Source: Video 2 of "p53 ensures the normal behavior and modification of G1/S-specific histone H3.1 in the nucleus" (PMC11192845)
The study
The authors ask whether the tumour suppressor p53 affects how the histone H3.1, made mainly in the G1/S phase of the cell cycle, behaves and is modified in the nucleus of cultured human and mouse cells.

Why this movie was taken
It is one of three FRAP (fluorescence recovery after photobleaching) recordings made without p53; three others were made with a p53 mutant (p53 QM) expressed. The cells are H1299, a human cancer line lacking p53, blocked with thymidine. Dronpa, a fluorescent protein with reversible photobleaching/photoactivation, was inserted at the end of the HIST1H3A gene, so green shows H3.1-Dronpa. Single panel, one nucleus (nucleus #2 of its figure). The nuclear fluorescence was bleached for 0.5 s with a 488-nm laser at full power; the caption assigns frames 1, 2 and 3 to the bleaching step without describing each. Then one image every 5 min for 2–3 h at very low laser power. No clock or scale bar is visible in the frames seen.

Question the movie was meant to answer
After the nuclear signal is bleached, does H3.1-Dronpa fluorescence change over time, how soon, and where in the nucleus?

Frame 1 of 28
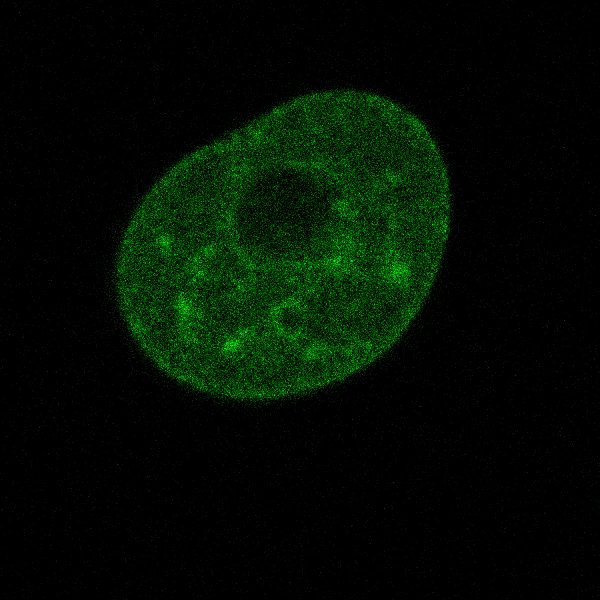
This H1299 nucleus has packed its DNA around nucleosomes, some of which carry H3.1 tagged with Dronpa at one of its own genes, so the signal maps where that histone sits in chromatin. The nucleus is still brightly labelled and evenly lit, which suggests the bleach has not yet taken effect. H3.1-Dronpa fills the nucleoplasm and gathers in a thin rim under the envelope and in several compact foci, probably denser heterochromatin. It is sparse in one large round area and a smaller one ringed by chromatin, most likely nucleoli, where DNA is dilute among ribosome-making machinery. No cytoplasmic signal stands out, so any soluble tagged pool there is small or too dim to see.

In other work, H3.1 is made mainly around S phase, imported with chaperones and deposited by CAF-1 behind replication forks; once in nucleosomes it exchanges slowly. Thymidine starves cells of dCTP and stalls them near the G1/S boundary or in S phase, so replication-linked deposition should be limited. Bleaching the nuclear signal will test whether fluorescence returns without p53, and where. Returning signal could mean newly made or imported H3.1, or redistribution of unbleached molecules, but Dronpa can also switch back on, so recovery alone will not prove new deposition.

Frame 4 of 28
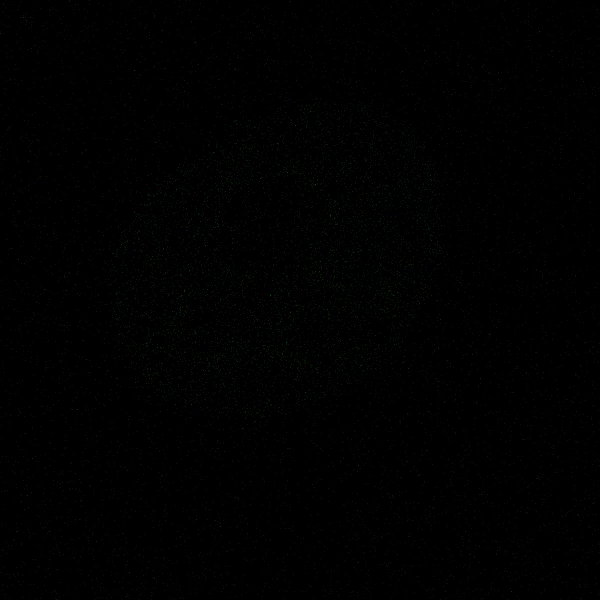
The bleach has driven nearly all the H3.1-Dronpa in this nucleus into a dark state, while the histones themselves almost certainly stay in their nucleosomes: half a second of light switches off the fluorophore and should not strip chromatin. The nucleus is at its darkest in the two images before this one, at under 1% of its starting signal.

By this frame a trace has already returned, about 2% of the starting level. If the regular 5-min series begins here, that is the first few minutes of recovery. The trace keeps the nuclear outline, is thinnest over the large presumed nucleolus, and is already stronger where some of the original foci lay.

A return that redraws the old chromatin pattern this early fits bound molecules flipping back on. No bright tagged H3.1 has flooded in from the cytoplasm, which fits a small soluble pool, although a modest influx could be too dim to see. Because the whole nucleus was darkened, exchange among its bleached histones will now be invisible. Any further rise must come from new or imported H3.1, or from Dronpa reactivating in place.

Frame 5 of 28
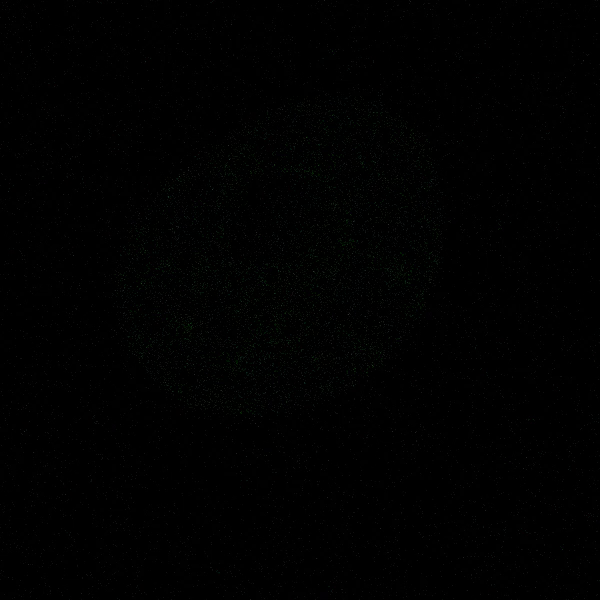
The nucleus regains a little more H3.1-Dronpa fluorescence. Over this one interval, probably 5 min, the chromatin brightens by about half, while the surroundings stay just as dim, so the rise is real even though the nucleus still looks almost black as recorded. It amounts to only 3–4% of the pre-bleach signal.

The return is broad, with no inward-moving front from the envelope, and the large presumed nucleolus remains comparatively poor in signal. The brighter spots lie where the brightest foci lay before the bleach, so fluorescence is reappearing where tagged chromatin already was. Darkened Dronpa flipping back on within existing nucleosomes would give this pattern. Mature H3.1-Dronpa arriving from the cytoplasm could look similar only if it entered chromatin in the same proportions as the histone already there. Histones translated after the bleach are less likely contributors, because their chromophore must mature before it glows.

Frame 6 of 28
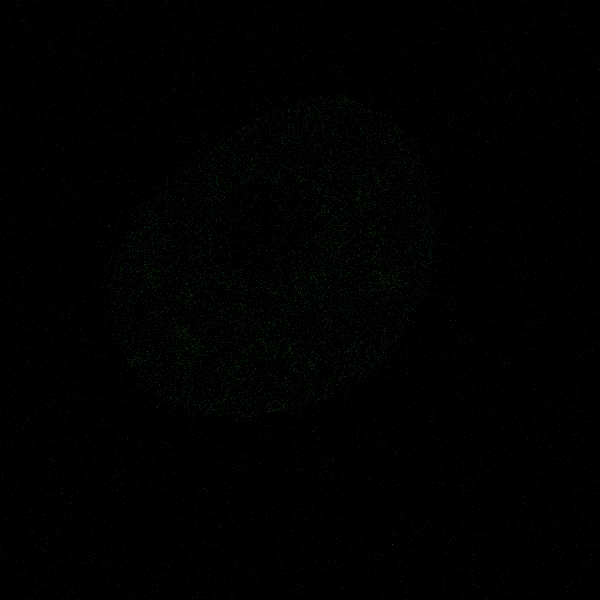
The nucleus carries on its slow return of H3.1-Dronpa fluorescence. The chromatin gains about as much as in the interval before, reaching roughly 5% of its pre-bleach level, and its outline now shows faintly without strong brightening. Equal steps with an unchanged background mark a steady recovery rather than noise.

The gain is spread through the chromatin in patches, while the large presumed nucleolus stays poor in signal. The patches sit at the sites of the original foci, once a slight turn of the nucleus is allowed for, so they are more simply dense, already labelled chromatin switching back on than new sites of deposition. No bright rim marks entry at the envelope, but that does not exclude import: soluble histones could diffuse across a nucleus well within the probable 5-min interval. Incoming mature H3.1 could still contribute if it were deposited in proportion to chromatin density.

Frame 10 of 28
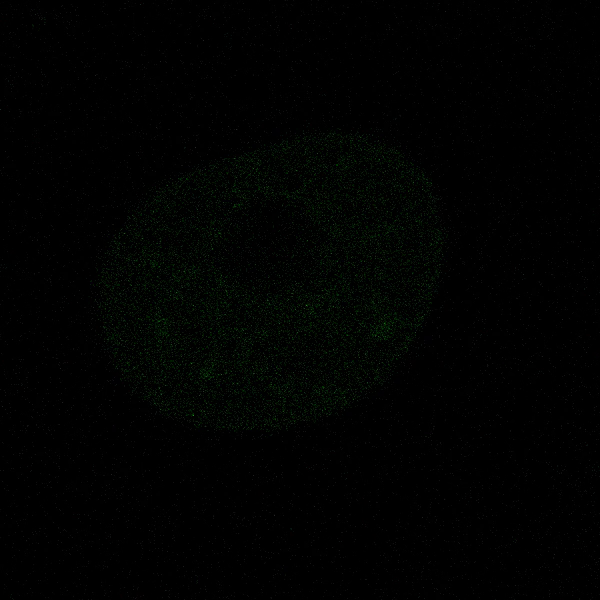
The nucleus is steadily regaining H3.1-Dronpa fluorescence. Over these four frames, probably about 20 min, the chromatin more than doubles in brightness without a sudden jump, until the nuclear edge is readily visible. It has reached about 11% of its pre-bleach level.

The signal grows throughout the chromatin while the large presumed nucleolus stays much darker. A freely diffusing pool would probably blur this boundary, so most glowing H3.1 is likely chromatin-bound. Several denser patches stand out, most clearly one near the envelope, and they fall where foci stood before the bleach. Dense, already tagged chromatin reappearing explains them better than fresh deposition at new sites. This restored pattern fits Dronpa reactivating in place, but slow import followed by widespread incorporation in the same proportions remains possible.

The nucleus also shifts, turns by some 10–15° within the image plane and flattens on the side nearest the nucleolus, as a live cell's nucleus can when the cytoskeleton pulls on it. The patches travel with it, as expected of domains fixed in chromatin.

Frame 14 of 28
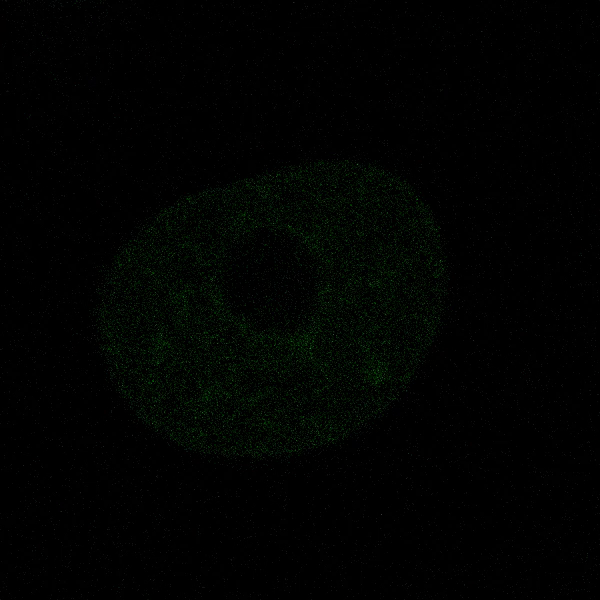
The nucleus keeps regaining H3.1-Dronpa fluorescence at a slow, fairly even pace over a further 20 min or so, with no burst and no front moving in from the envelope. It is still far below its pre-bleach brightness.

The large presumed nucleolus now stands out sharply because the chromatin around it brightens while its interior barely changes, though a small focal shift may help. A denser patch emerges at its border, and the patch near the envelope persists as the whole nucleus drifts. Patches that keep their place in a moving nucleus are probably chromatin domains rather than noise or freely diffusing histone.

Chromatin beside nucleoli is often heterochromatin that replicates late, so strong replication-linked deposition there would be surprising under thymidine. Dense, already labelled chromatin switching back on explains it more simply. Roughly 50 min after the bleach, however, histones translated since then may have matured enough to contribute.

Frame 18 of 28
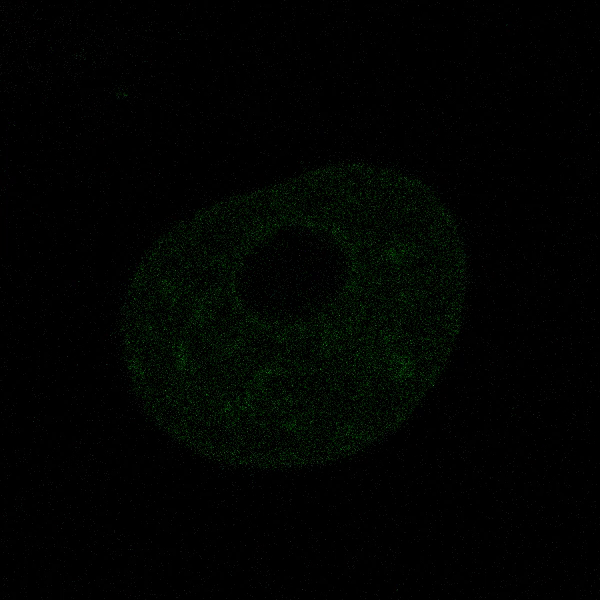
The nucleus keeps regaining H3.1-Dronpa fluorescence at the same steady pace over these probable 20 min, gaining as much as in the 20 min before and reaching about a fifth of its pre-bleach level. A sudden release of stored histone or a wave of deposition would look different, but in-place Dronpa reactivation and a steady supply of new H3.1 both still fit about 75 min after the bleach.

The chromatin near the envelope keeps its denser patch throughout, and other patches sharpen, one between the large nucleolus and the envelope and one on the nucleolus's far side. The nucleolar interior stays dark, so returning signal is still tied to chromatin.

The patch at the nucleolar border, which I read as perinucleolar heterochromatin, separates from that border and fades, so that label is less secure. Meanwhile the nucleolus changes from round to oval, about a quarter longer than wide, and the nucleus turns slightly back within the image plane. The nucleus is probably deforming or tilting as well, bringing different chromatin into the optical section, so a patch appearing or fading need not mean histone was deposited or lost there.

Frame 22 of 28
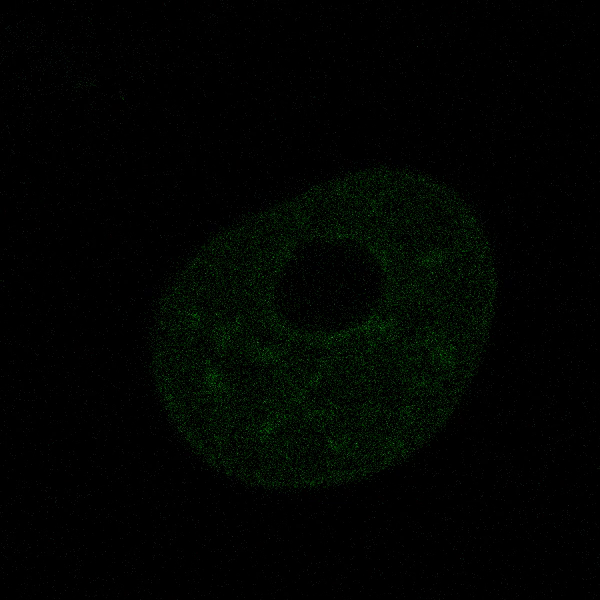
The nucleus continues its steady recovery, reaching about a quarter of its pre-bleach H3.1-Dronpa signal some 95 min after the bleach. Over this probable 20 min the chromatin gains at least as much as in either of the two 20-min intervals before, with no burst or plateau. As the whole nucleus drifts, several patches keep their arrangement around the nucleolus, as expected of tagged histone held in chromatin domains rather than diffusing freely.

A denser band gradually emerges along the nucleolar border facing the nuclear centre, while the nucleolus stays oval and its interior stays dark. This makes perinucleolar heterochromatin plausible again, though it may not be the patch I saw earlier. The patch near the envelope softens late on, so a changing optical section could explain both.

Darkened Dronpa is usually described as recovering over many hours in vitro, so a quarter in this time seems fast for relaxation alone. Warmth can speed such recovery, however: in Phanta, another protein that photoswitches much like Dronpa, the half-time falls from 18 min at 21°C to 5 min at 37°C (PMC3786930). Reactivation in place could therefore still supply most of the gain, and H3.1 supply could add to it.

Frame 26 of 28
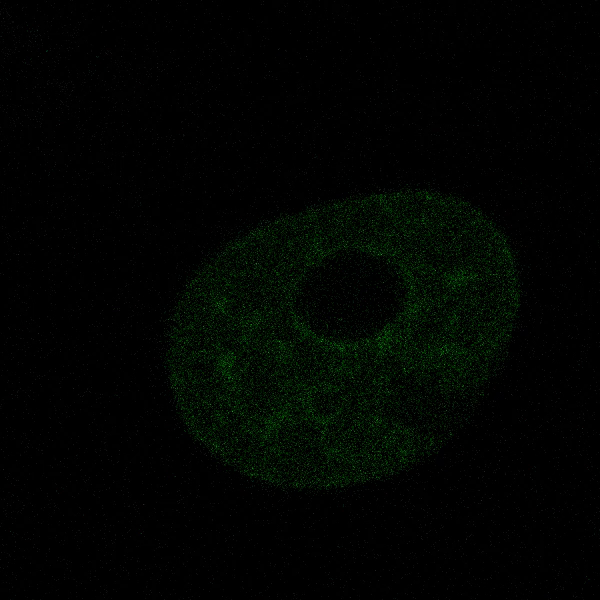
The nucleus goes on gaining H3.1-Dronpa signal over this probable 20 min, by roughly an eighth, to about 28% of its pre-bleach level. The rise is a little slower than before but has not stopped. Replacement or reactivation is therefore still under way roughly 115 min after the bleach, with no late wave of deposition. Some slowing is expected as fewer darkened Dronpa molecules remain, and each 488-nm image could switch a few off again.

The chromatin bordering the nucleolus keeps its denser band throughout, and a patch between the nucleolus and the envelope persists too, as the nucleus drifts. That persistence strengthens the perinucleolar heterochromatin reading and suggests stable, chromatin-bound H3.1. A small ringed gap, perhaps the second nucleolus, also becomes visible again.

The nucleus also begins to change shape. In the last two frames, the chromatin toward the envelope on the side away from the nucleolus dims and its edge blurs, while the rest of the nucleus keeps brightening. Such an abrupt, local change in one place fits the envelope starting to indent, or tilting or thinning out of the optical section, better than local histone loss.

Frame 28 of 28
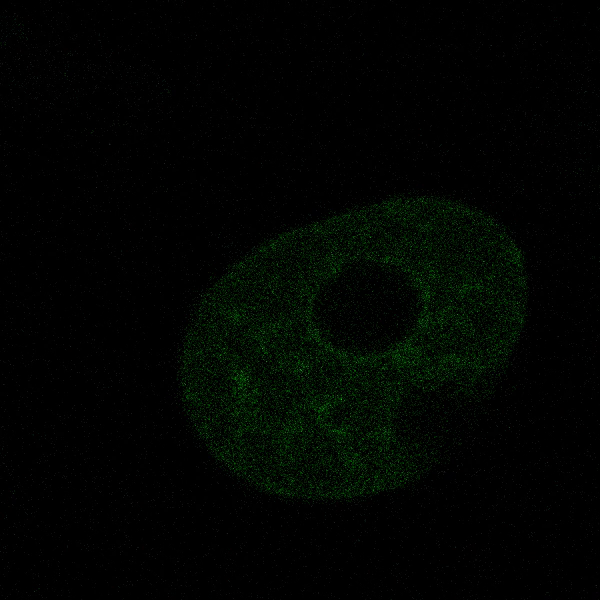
The nucleus ends about two hours after the bleach still gaining H3.1-Dronpa signal, at roughly 30% of its starting level. It also changes shape: the dim chromatin near the envelope opens into a broad notch over these two frames. Faint signal lingers inside, so the envelope is probably folding inward, with chromatin remaining above or below the focal plane. A cytoplasmic structure or cytoskeletal force could be pressing there. The chromatin outside the notch keeps brightening, so the notch is unlikely to be histone loss.

H3.1 still borders the large nucleolus and outlines a smaller gap, perhaps the second nucleolus. Overall, fluorescence returned within minutes, faintly and throughout chromatin, and kept rising with only gentle slowing, without filling the nucleolus and without reaching a plateau. In-place Dronpa reactivation explains this most simply, because the pre-bleach pattern of foci came back, though slow H3.1 supply deposited in the same proportions remains possible. Blocking translation, or measuring recovery in fixed cells, would help separate them; p53's effect requires the matched p53 QM nuclei.

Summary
H3.1-Dronpa marks where this histone sits in the nucleus's chromatin: throughout the nucleoplasm, denser in probable heterochromatin foci, and sparse in the presumed nucleoli (frame 1). The bleach switched over 99% of the signal dark by frame 2, probably without removing histones from nucleosomes. A trace was back by frame 4 (about 2% of the start), and the chromatin then brightened steadily: about 11% by frame 10, 20% by frame 18, 25% by frame 22 and 30% by frame 28, some 2 h after the bleach. The pace eased late on but never reached a plateau. No burst or inward front appeared, and the large nucleolus stayed dark while the nucleus drifted, turned and changed shape.

Thymidine should limit replication-linked deposition. Darkened Dronpa returning in existing nucleosomes explains the widespread gain most simply, because the old pattern of foci reappeared. If recovery ran on to the pre-bleach level, its half-time would be about 4 h. That is faster than the many hours usually quoted for Dronpa in vitro, although warmth shortens recovery in another photoswitching protein, Phanta (PMC3786930). New or imported H3.1 may therefore also contribute. Times assume one image every 5 min from about frame 4.

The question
Yes, fluorescence changes. It falls nearly to black by frame 2, is already rising by frames 4 and 5, and is unmistakable by frame 10. It returns broadly through chromatin, stronger at the original foci and along the nucleolar border, but barely inside the large nucleolus (frames 14, 22 and 28). The movie answers when and where clearly, within the limits of a dim signal and one optical section. It answers only partly overall, because it cannot say whether the glowing H3.1 is new, imported or reactivated in place. The percentages assume that frame 1 and later frames were lit alike. Unbleached nuclei in companion recordings stay bright after the bleach, some dropping only at the bleach itself, so the figures are probably a fair guide, but not exact. One nucleus without p53 cannot show what p53 does; the p53 QM recordings are needed.

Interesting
1. The nucleus recovers its original H3.1 pattern. The foci of frame 1 reappear from frames 4–6 onward and can still be matched at frame 28, once the nucleus's rocking by some 10–15° in the plane is allowed for. I am fairly confident of this, and it favours stable, chromatin-bound H3.1. It does not by itself exclude new histone deposited in proportion to chromatin density. Repeating the bleach in fixed cells would test this.

2. The nucleus develops a broad notch, starting as local dimming in frames 25 and 26 and opening by frame 28. Its envelope probably folds inward under cytoskeletal force or an adjacent organelle, though tilting could contribute. I am fairly sure the shape changes, but unsure why. Z-stacks with lamin and actin or microtubule markers, plus cytoskeletal inhibitors, would help.

3. Chromatin forms a denser band beside the nucleolus (frames 21–28), on its inner side up to about 40% brighter than the surrounding chromatin; no such band stood out in frame 1. It may be perinucleolar heterochromatin or local H3.1 enrichment, but the nucleolus also looks larger and sharper than in frame 1, so a better-centred optical section could reveal it. My confidence is low to moderate. DNA, H3K9me3 and nucleolar markers, with pulse-labelled H3.1, would distinguish these.

